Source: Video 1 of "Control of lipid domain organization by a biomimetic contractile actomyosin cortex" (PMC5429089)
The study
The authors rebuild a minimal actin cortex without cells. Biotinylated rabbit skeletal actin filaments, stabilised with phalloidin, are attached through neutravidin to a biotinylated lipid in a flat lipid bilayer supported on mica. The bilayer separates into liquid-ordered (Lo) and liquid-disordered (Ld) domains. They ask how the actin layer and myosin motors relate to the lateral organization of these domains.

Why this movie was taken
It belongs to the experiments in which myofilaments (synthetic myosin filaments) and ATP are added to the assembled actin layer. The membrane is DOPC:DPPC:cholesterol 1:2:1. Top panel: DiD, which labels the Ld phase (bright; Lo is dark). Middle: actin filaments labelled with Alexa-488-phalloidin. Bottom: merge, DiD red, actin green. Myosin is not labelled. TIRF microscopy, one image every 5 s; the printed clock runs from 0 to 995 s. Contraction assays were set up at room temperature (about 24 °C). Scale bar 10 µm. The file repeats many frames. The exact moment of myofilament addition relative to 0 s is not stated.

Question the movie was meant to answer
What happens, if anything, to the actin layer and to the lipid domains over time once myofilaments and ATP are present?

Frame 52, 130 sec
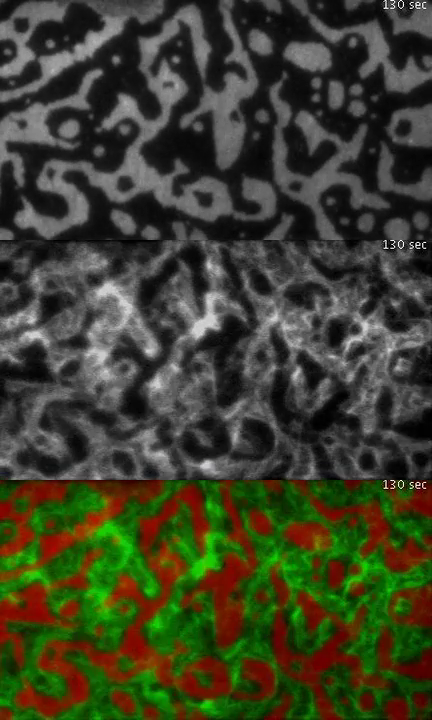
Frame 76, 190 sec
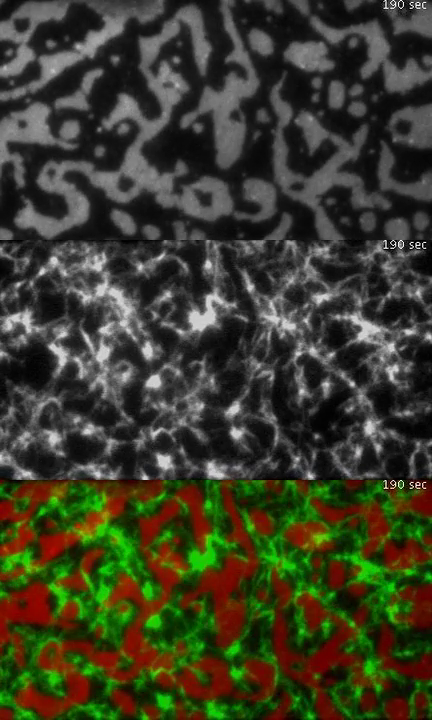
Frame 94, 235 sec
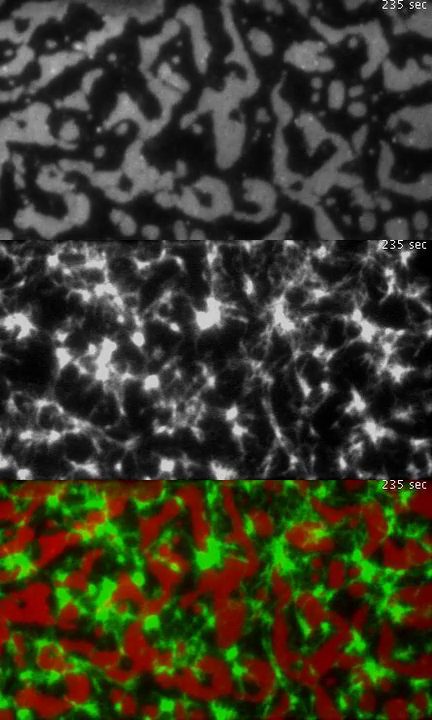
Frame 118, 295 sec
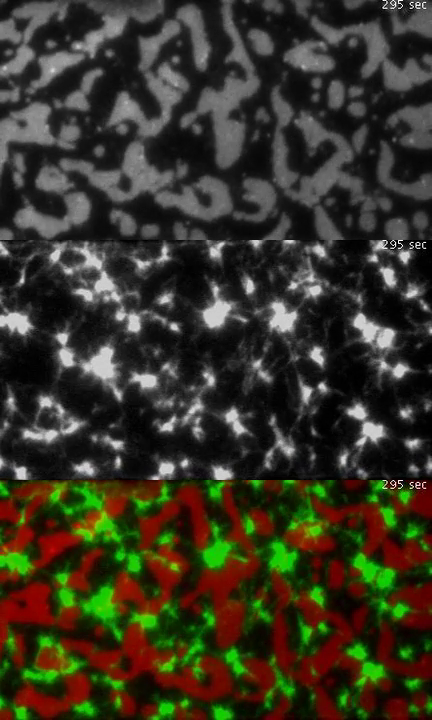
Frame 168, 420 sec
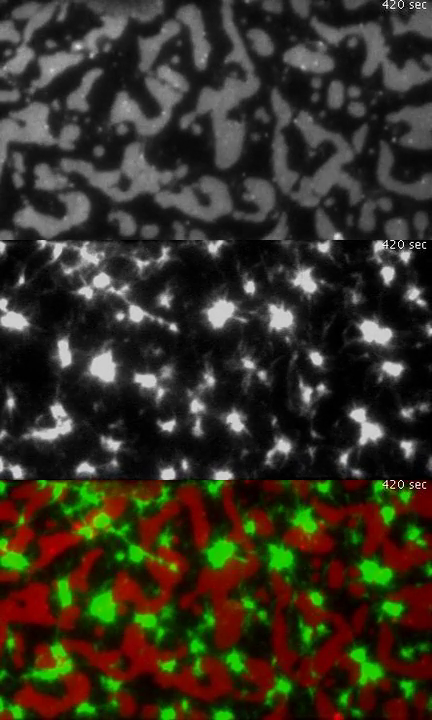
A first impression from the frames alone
Contracting actin cuts Ld domains at narrow necks, and actin gathers before the first cut. Frames: necks that keep their shape until about 95 s thin and part once actin moves. At the first neck, actin gathers by 115-130 s and the neck parts at about 145-160 s. Several later cuts lie under or beside foci. Ld pieces increase while Ld area stays near 40% (notes). Inference: anchors that prefer Lo drag Lo lipid across the neck, so actin acts as a lipid-cutting machine. Alternatives are line tension released when actin pinning is lost, or a steric barrier formed by the focus.

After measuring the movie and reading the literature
Thin lipid bridges narrow where contracting actin gathers
In one movie of an artificial membrane with actin and motor proteins, thin bridges of fluid lipid narrowed most where actin gathered, with 7 of 9 high-actin bridges thinned by 420 s against 1 of 12 low-actin ones; the paper already reports that such domains split, but not this bridge-by-bridge relation.

The tests that would settle the cause, a matched movie without myosin or ATP and one with Ld-preferring anchors, are not among the supplied files. What follows is association in one field.

A flat membrane carries branching fluid (Ld) domains within an ordered (Lo) phase that holds the actin. Before contraction the necks are still (3% variation). Then actin gathers into foci and the Ld pattern goes from about 40 pieces to 56-63 while its area stays near 40%.

The first reader's example is real: the neck narrows from 2.85 to 1.19 px between 90 and 140 s, after actin rises at 100 s. But it was barely resolved and already crossed by an actin strand at time zero.

The full set is stronger. Across 29 narrow necks, more local actin means more thinning (partial rho -0.71 after allowing for starting width and actin). This survives spatial thinning and a shifted-map test. By 420 s, 7 of 9 high-actin necks had thinned against 1 of 12 low-actin necks, of which 5 widened; by 670 s, 6 of 9 against 0 of 12 had lost half their width. Thinning irrespective of nearby actin is thus excluded in this field.

The exceptions matter. By 670 s, 4 of 12 low-actin necks had thinned too. Actin rose first in 9 of 13 early cases, but 3 had no rise, and 3 of 7 necks that never thinned did have one. After 300 s, 6 of 9 thinnings happened where actin had left, which suits slow relaxation. Eleven of 26 Lo necks also thinned, and lipid signal fades somewhat beneath late foci.

Mechanism is only partly supported. The paper's Fig 2C shows an Ld network in pieces after actin binding with no myosin, so motors are not required for fragmentation; here they probably set when and where it happens (inference). Drag and crowding cannot be separated, and actin amount predicts thinning better than flow speed.

Repeats are limited. Videos 3 and 4 are crops of this movie. Video 2 splits, but its ten necks do not confirm the actin relation; Video 5 shows a weak trend, with twice as many gaps widening as narrowing.

The main finding and the drag model are the paper's own. The neck-by-neck dependence and late actin-poor thinning are a refinement I did not find there.

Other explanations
1. Relaxation after actin pinning is lost. For: 6 of 9 thinnings after 300 s occur with actin below 0.6x baseline. Against: early thinning is strongest where actin rises. About 55% for the late cases, 15% as main cause of early ones.
2. Actin adhesion or wetting without motors. For: Fig 2C shows a connected Ld network in pieces 32 min after actin was added, with no myosin, so the first reader's refuting outcome 'same fragmentation without myosin' is partly met. Against: here actin had been incubated about 45 min (Methods) and necks were still until actin moved. About 15% as main early driver.
3. Steric barrier or crowding by the focus. For: amount predicts better than flow speed. Cannot be separated from drag here; about 25% as main form of the actin effect.
4. Drift, focus or DiD dimming under actin. Drift small, first cut persists after refocus, no dimming at 200 s; partial dimming at 420 s. Below 10% for the whole effect.
5. Narrowest necks simply break. Starting width does not predict outcome (rho -0.10, p=0.63, n=27). Rejected in this range.

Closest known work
PMC5429089 (source, opened): nearest. Same system, splitting and anchor-drag model. Left as new: neck-by-neck actin dependence, order of events, low-actin necks that widen, late actin-poor thinning.
PMC3957580 (Honigmann 2014, passages opened): bound actin patterns ternary bilayers according to the pinning lipid; the passages read do not describe contraction cutting existing domains.
PMC7616522 (passages opened): methods paper; the search terms hit only its reference list.
Koster 2016 (PNAS) not found by search; known only through the source's text, which says Lo domains disappeared and Lo area fell there.

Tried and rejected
Ld object count alone: flickers at weak necks, so integrated neck intensity was used. Starting width as predictor: none. Peak flow speed: weaker than amount. Videos 3 and 4 as repeats: crops. Video 2 neck test: not significant. Lo necks as mirror: final width rises with actin (rho +0.62, n=26), but they share boundaries with Ld necks, so this is not independent, and 11 of 26 thinned. A fixed actin-to-thinning delay: not supported, lags run 15-125 s and the rate correlation is weak.

